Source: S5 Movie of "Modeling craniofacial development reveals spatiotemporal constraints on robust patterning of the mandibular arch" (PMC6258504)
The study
The authors combine gene expression measurements and live imaging of zebrafish embryos with a computational model of how the mandibular arch, which forms upper and lower jaw skeleton, is divided into dorsal, intermediate and ventral domains.

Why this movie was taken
It is one of the live recordings of a patterning-gene reporter that the model is compared with. A live dlx5a:eGFP;sox10:lyn-tdTomato double-transgenic embryo, with no treatment stated, was mounted laterally in agarose and imaged by confocal microscopy at 28.5°C. Green is eGFP from the dlx5a reporter (protein, not mRNA); red is tdTomato in all neural crest-derived cells, including arch cells. Single panel, maximum projections. Anterior is left; pharyngeal arches 1 and 2 are in the centre; yolk autofluorescence is at lower right. Printed clock 19 to 35 hpf (hours post-fertilization), 17 frames, so about 1 h apart (inferred). Scale bar 50 µm.

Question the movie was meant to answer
Where and when does the dlx5a reporter appear among the neural crest cells of the arches, and how do the arches change shape?

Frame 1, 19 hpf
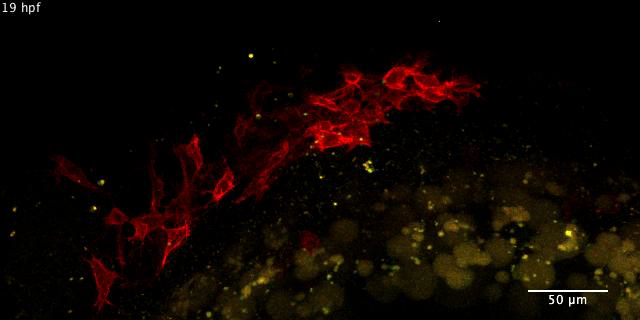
Cranial neural crest cells are still migrating and have not yet packed into arches. These cells leave the dorsal neural tube, move ventrally and fill the pharyngeal arches; in the first, mandibular arch they later build the upper and lower jaw skeleton. Other work shows that Edn1 and BMP signals from tissues around the ventral arch turn on genes such as dlx5a in ventral and intermediate crest, while Jagged-Notch signalling supports dorsal identity. Here lyn-tdTomato outlines the membranes of sox10-expressing crest cells, and eGFP reports dlx5a regulatory activity, with a delay for the protein to be made and mature and with persistence after transcription falls.

At 19 hpf the crest forms a loose, slanting band above the yolk. Its anterior cells are scattered and stretched, with thin processes and wide gaps, as expected of migratory mesenchyme; some probably lie around the developing eye. Further back, cells touch in denser clusters, and the rearmost extend fine protrusions, but I cannot yet assign them to arch 1 or 2.

No crest cell shows clear eGFP. The specks and yolk globules are autofluorescent, so the dlx5a reporter is either still off or below detection, giving a baseline for its onset.

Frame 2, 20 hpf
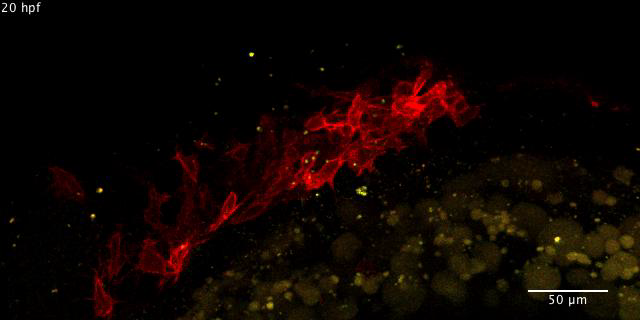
The crest is still migrating but is gathering into a more continuous mass, as it would before packing into arches. In the middle of the band, cells that were in separate clusters an hour ago now overlap along a slanting sheet, and its ventral margin has moved roughly 15-20 µm toward the yolk. Nearby autofluorescent granules sank by a similar amount while a more dorsal speck stayed put, so some of this descent is probably shared tissue movement or a tilt of the embryo, rather than crawling alone.

Pointed processes still fringe the ventral edge, and spindle-shaped cells bridge toward the sparser anterior crest, consistent with active, contact-rich migration. The most posterior cells have drawn into a tighter cluster, and a faint labelled strand has appeared behind them, possibly a later crest stream. No boundary yet separates arch 1 from arch 2.

The dlx5a reporter remains undetectable: only punctate autofluorescence overlies crest cells, with none of the cell-filling signal expected of eGFP.

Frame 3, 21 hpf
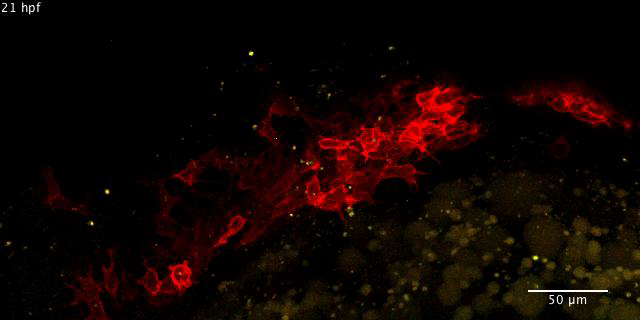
The crest is sorting into distinct masses. The faint strand behind the main band is now a bright, elongated cluster about 75 µm long, separated from it by roughly 20 µm. So quick a change probably reflects cells moving into the imaged depth or accumulating tdTomato, as well as migration. It supports a separate, more posterior crest stream, though I cannot tell whether this is arch 2 or a post-otic stream.

The main mass has deepened dorsoventrally, with a ventral lobe beneath its brighter, denser dorsal cells. Its lower margin is about 13 µm nearer the yolk, but adjacent granules sank similarly, so tissue movement again contributes. Ventral cells still send out thin protrusions, and a rounded indentation beside the lobe could foreshadow an arch boundary.

Among the sparse anterior crest, one cell has rounded up with short projections, possibly before dividing. No crest cell shows cell-filling eGFP, so the dlx5a reporter remains undetectable as the crest gathers.

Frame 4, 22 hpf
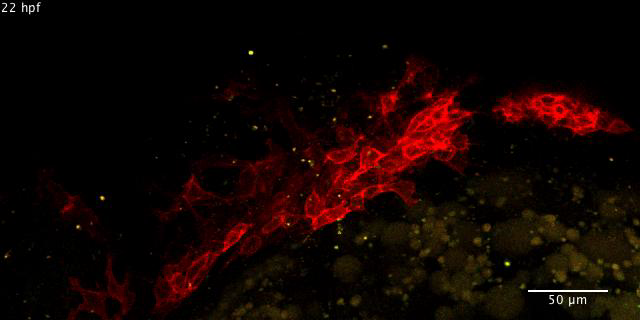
The crest is changing from loose mesenchyme into compact, aligned streams. In the rear of the main mass, cells that were rounded or irregular an hour ago now lie side by side as spindles pointing ventrally and anteriorly, probably polarised along their route into the arches. Beneath them, thin pointed sheets still reach toward the yolk on both sides of the indentation, so that possible boundary persists but remains open.

The anterior crest along the yolk has joined into a chain about 70 µm long where cells were separate before. The rounded cell can no longer be singled out there; it may have divided or respread. The posterior stream has thickened into a packed cluster, and the gap to the main mass has narrowed from nearly 20 µm to about 12-14 µm. The stream's front moved about 11 µm anteriorly, but the main mass's rear edge only about 3 µm and nearby yolk roughly 5 µm. Shared tissue movement therefore accounts for part of the approach, and the stream's own advance, or more of it coming into the imaged depth, for the rest.

No crest cell yet shows cell-filling eGFP, so this gathering precedes detectable dlx5a reporter.

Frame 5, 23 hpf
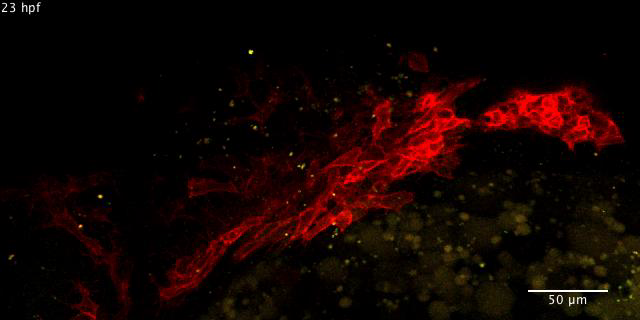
The crest cells in the main mass are lengthening and aligning into a directed stream. Irregular outlines of an hour ago are now long, parallel spindles running anteriorly and ventrally from the dense rear into the chain beside the yolk. This suggests collective migration, with contact between neighbours probably keeping them polarised, although stretching of the surrounding tissue could add to it. Ventrally, the thin sheet in front of the indentation has become a blunter lobe, so the possible arch boundary persists.

The posterior stream is brighter and thicker, bulging ventrally at its rear. Its front edge has moved about 7 µm anteriorly while the main mass's rear edge barely shifted, narrowing the gap to about 10 µm, with a faint bridge of membrane signal. Far anteriorly, stellate cells have given way to a slender curved strand, probably periocular crest.

No crest cell has cell-filling eGFP, so this alignment still precedes detectable dlx5a reporter.

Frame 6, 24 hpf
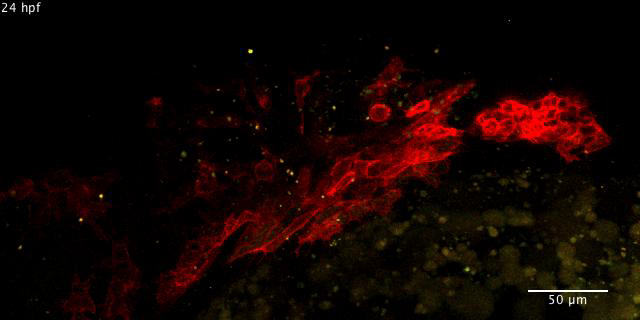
The crest cells keep packing into discrete streams, and some may now be dividing. Just dorsal to the main mass, where an elongated cell lay an hour ago, a smooth ring of membrane about 13 µm across stands apart from its neighbours. This is probably the same cell rounding for mitosis, although a dying or detaching cell could look similar.

In the main mass, spindles still run anteriorly and ventrally, but a clear cleft now separates the anterior chain from the cells behind it. The chain may be splitting off as its own sub-stream, or tissue stretching may have opened the gap.

The posterior stream keeps nearly the same length, about 85 µm, while its membrane-labelled area grows slightly, so it is filling out rather than contracting. It and the rear tip of the main mass moved anteriorly together, so the gap of nearly 10 µm did not close further.

A faint diffuse tint lies within ventral cells just behind the cleft and trails along the ventral margin toward the rear of the main mass; dorsal crest lacks it. Because it follows spindle-shaped cells it may be the first trace of dlx5a reporter, but yolk autofluorescence lies close by, so I would not yet call onset.

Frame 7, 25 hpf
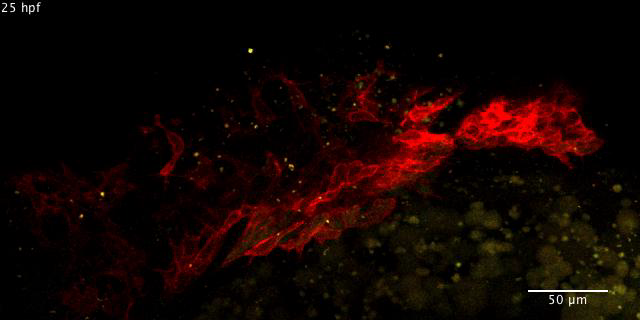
The dlx5a reporter is probably just becoming detectable in ventral crest. The faint diffuse tint noted an hour ago has strengthened behind the cleft and now also fills cells further back along the ventral margin. It follows membrane-bounded cell interiors, as cytoplasmic eGFP would, and the position fits crest close to ventral Edn1 and BMP sources. The rear ventral corner of the posterior stream carries a similar faint signal, set apart from the yolk by a dark gap, while the dorsal cells of both masses remain at background. The signal is no brighter than the yolk, but its cell-shaped, ventral-only pattern makes autofluorescence an unlikely explanation. Transcription must have begun earlier, because eGFP takes time to accumulate and mature.

The posterior stream is extending forward: its front advanced about 12 µm and its rear only 4-5 µm. It now almost touches the main mass, whose rear tip moved forward about 6 µm. Shared tissue movement could account for the common shift, while the extra advance suggests migration or cell rearrangement.

The round cell is gone. An irregular cell with a dorsal process lies nearby, so it may have respread; I see no clear daughter pair to support division. The cleft beside the anterior chain persists.

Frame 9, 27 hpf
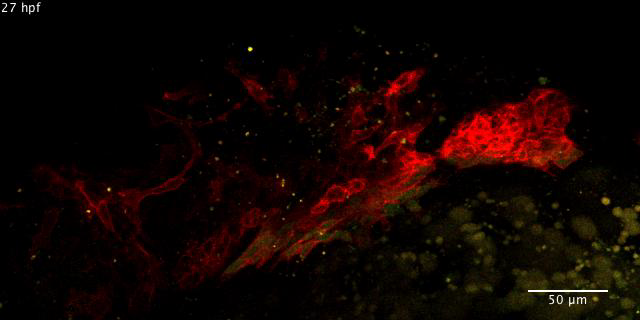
The dlx5a reporter is now on in ventral crest of both masses, which strengthens the tentative onset call at 25 hpf. By 26 hpf eGFP already outlined the ventral margin of the main mass and a thin rim beneath the posterior stream, and it has brightened in both since. Diffuse eGFP now fills spindle-shaped cells along the lower margin of the main mass and is greener than the yellowish yolk, while the dense dorsal cells show none. Matching ventral bands favour these masses being arches 1 and 2, both probably responding to ventral Edn1 and BMP. A small eGFP patch beneath the main mass lacks a clear membrane outline, so it may not be crest.

The posterior stream has deepened dorsally at its rear. Its front and rear moved about 10-15 µm anteriorly, much like the main mass's rear tip, so shared tissue movement probably dominates. Several compact, rounded cells have appeared along the main mass's dorsal edge, perhaps packing or preparing to divide. Far anteriorly, crest cells have linked into a long curved strand, possibly around the eye.

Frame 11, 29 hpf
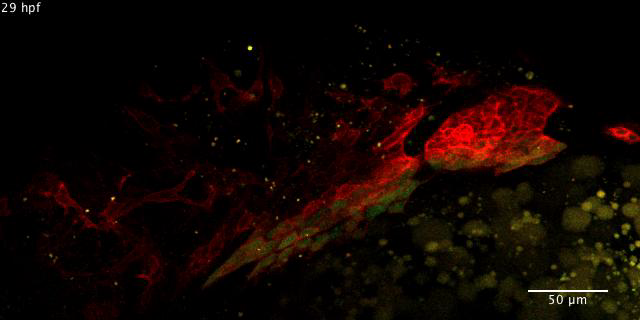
Ventral crest keeps accumulating eGFP, making the dorsal-ventral pattern clearer. In the main mass, probably arch 1, eGFP now fills most spindle cells along the ventral side, unevenly from cell to cell, perhaps reflecting different start times or signal exposure. In the posterior mass, probably arch 2, the thin ventral rim has thickened into a band, while dense dorsal cells still show none. Ventral Edn1 and BMP could produce this, but continued reporter build-up makes weakly expressing cells visible later, so the widening need not be a spreading signal.

The patch beneath the main mass now lies against its outlined ventral cells, making crest identity more likely than I suggested.

The masses moved anteriorly together by about 10 µm, and a new crest cluster entered behind them, so shared tissue movement again dominates. The posterior mass's pointed front has become blunt along a smooth, unlabelled slit, possibly the first pharyngeal pouch. The main mass's rounded dorsal cells are no longer distinct, and I cannot tell whether they divided.

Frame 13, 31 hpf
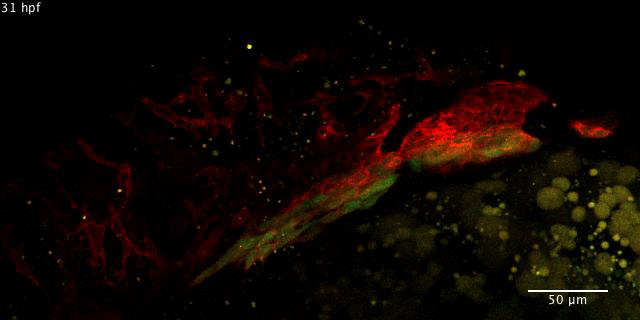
Ventral and intermediate crest keeps accumulating eGFP, most conspicuously in the posterior mass, probably arch 2. There the ventral band has risen to roughly the lower third of the mass and now runs almost its full length, while dorsal cells still show none. Edn1 and BMP input could be recruiting more dorsal cells, but reporter build-up in weak expressers would look similar. Below the band's anterior half, a blurred fringe of crest lacks strong eGFP. In other work Hand2 represses dlx genes in the most ventral crest (PMC3691169), but this fringe could also be out-of-focus or late-starting cells.

Arch 1 has become a slimmer, smoother wedge, with its rear ventral bulge drawn in and eGFP strong along that edge. Its rear and arch 2 moved anteriorly by about 13-15 µm, but its front tip less, so it shortened slightly. Arch 2's front now tapers against arch 1 below the narrowed slit, supporting a pouch-like separation.

The cluster behind, probably arch 3, follows and now carries faint eGFP of its own. Its membranes were well labelled two hours ago when it had at most a trace, so this looks like later reporter onset in a more posterior arch.

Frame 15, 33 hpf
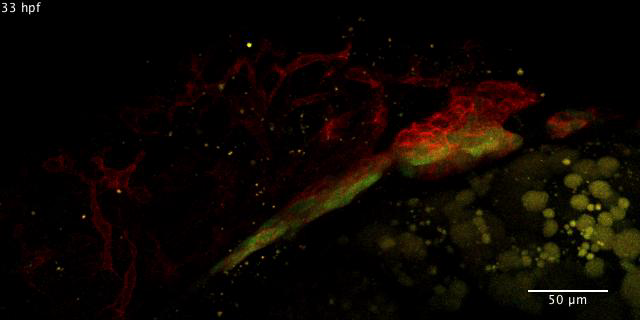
The dlx5a reporter is still strengthening across ventral and intermediate crest, and arch shape is diverging. Arch 1 has become a thin, smooth rod with eGFP along nearly its full length, and eGFP-negative crest remains only as a loose dorsal fringe near its rear. Tissue stretching or rotation out of view could contribute to this slimming.

Arch 2 is bulging ventrally, and its eGFP band now occupies nearly half its depth. Its dorsal limit is fairly sharp, except for a narrow spur of weak eGFP that has appeared in its rear half and reaches into otherwise negative dorsal crest. A sharp limit is consistent with dorsal Jagged-Notch opposing ventral Edn1 and BMP, though reporter build-up also widens the band. The eGFP-poor ventral fringe has persisted and thickened to about 6-9 µm, making a distinct Hand2-type domain somewhat more plausible, though not proven.

The cluster behind, probably arch 3, has enlarged and moved about 13 µm anteriorly, compared with roughly 9 µm for nearby yolk, so much of this is shared movement. Its eGFP, only just apparent two hours ago, now extends through most of the cluster, supporting later onset in posterior arches. The notch behind arch 2 has deepened, possibly marking the second pouch.

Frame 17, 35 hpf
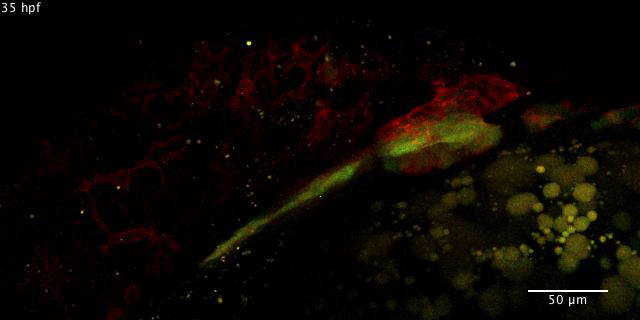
The dlx5a reporter in arch 2 is now consolidating its domain more than spreading. Its eGFP has brightened into a nearly continuous band whose dorsal limit rose only about 1-4 µm, against about 8-11 µm over the previous two hours. Most dorsal crest still shows none, but the weak dorsal spur has brightened, so a few cells above the band also express the reporter. The slowing while eGFP builds up favours a real boundary, consistent with opposing dorsal Jagged-Notch and ventral Edn1-BMP inputs, although it is not yet fixed. The ventral fringe has deepened to about 9-14 µm and carries roughly a third of the band's eGFP, some of which could be blur from the band. In other work Hand2 represses dlx genes ventrally (PMC3691169), so a Hand2-type domain remains plausible but unproven.

Arch 1 has thinned further into a narrow rod that is mostly eGFP-positive, and its eGFP-negative dorsal fringe is nearly gone. The cells may be stretching, intercalating or turning out of view. Membrane signal has also faded, but the eGFP-bearing part narrowed while it brightened, so fading alone does not explain the slimming.

Arch 3, faintly eGFP-positive, moved about 15 µm anteriorly, against roughly 12 µm for nearby yolk. Another eGFP-bearing cluster follows it, probably arch 4, supporting expression of the reporter across serial arches.

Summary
Cranial neural crest cells migrate into the arches, and local signals then give them dorsal-ventral identities. Other work shows that ventral Edn1 and BMP promote dlx5a expression (PMC4109847), while Jagged-Notch supports dorsal identity.

From 19 to 21 hpf, loose, protrusive crest gathered into separate masses. At 22-23 hpf, cells in the main mass, probably arch 1, aligned as spindles. The posterior mass, probably arch 2, filled out and nearly met it by 25 hpf. The dlx5a reporter was not convincing through 23 hpf, a trace in ventral arch 1 at 24, probable in ventral arch 1 and the rear corner of arch 2 at 25, and clear along both ventral margins by 26-27. By 29 hpf most ventral arch 1 spindles contained eGFP. Arch 2's band rose to about half the arch's depth by 33 hpf, then its dorsal edge slowed while it brightened, which favours a real boundary, although a weak spur reached beyond it. Arch 1 narrowed to a rod, arch 2 became a deep, rounded mass, and clusters followed behind, turning on eGFP later. Shared tissue movement explains most of the anterior displacement: from 29 to 35 hpf arch 2's rear moved about 37 µm and nearby yolk roughly 34 µm.

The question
The movie answers it partly. The location is clear: the reporter appears in ventral crest of the probable arches 1 and 2 and strengthens there, while most dorsal arch 2 crest stays negative (29 and 35 hpf), apart from the spur. Timing is approximate: eGFP is absent at 19 and 22, doubtful at 24, probable at 25 and convincing by 26-27 hpf. Transcription must start earlier, and persistent protein can hide later shut-off. Shape change is visible as scattered crest (19), aligned streams (22-25), a wedge beside a rounded mass (29), then a thin rod beside a mass with a deep ventral half (35). Projection, dimming and tissue movement limit measurement, and arch 1's dorsal boundary is poorly resolved.

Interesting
1. Arch 2 keeps an eGFP-poor ventral fringe that deepens from about 4-6 to 9-14 µm between 31 and 35 hpf. Hand2 may repress dlx5a there, since it restrains dlx genes ventrally in other work (PMC3691169), but late-starting or deeper cells could look similar. Confidence is moderate. Imaging optical sections with a hand2 reporter, and repeating in hand2 mutants, would test this.

2. Arch 1's mean visible width fell from roughly 19 to 8 µm between 29 and 35 hpf, yet its length also fell, from about 155 to 125 µm. The projected area therefore shrank by about two-thirds, whereas simple convergent extension should lengthen the arch. Its eGFP-bearing part narrowed while brightening, so membrane fading alone is not enough; cells may have turned out of view or the arch may have been reshaped in depth. Confidence is low to moderate. Three-dimensional tracking with a nuclear label would distinguish these.

3. Reporter onset is nearly simultaneous in arches 1 and 2 but later behind them. Ventral arch 1 shows a trace at 24-25 hpf and arch 2 at 25-26, a lag close to the one-hour frame spacing. The next cluster entered view at 28 hpf with labelled membranes but almost no eGFP, and became faintly positive by about 31; a further eGFP-bearing cluster followed at 34-35. Arches may respond in order of maturation or Edn1 exposure, although depth confounds this. Confidence is moderate. Timed dlx5a and edn1 in situ hybridisation, plus early or late Edn1 receptor inhibition, would test it.

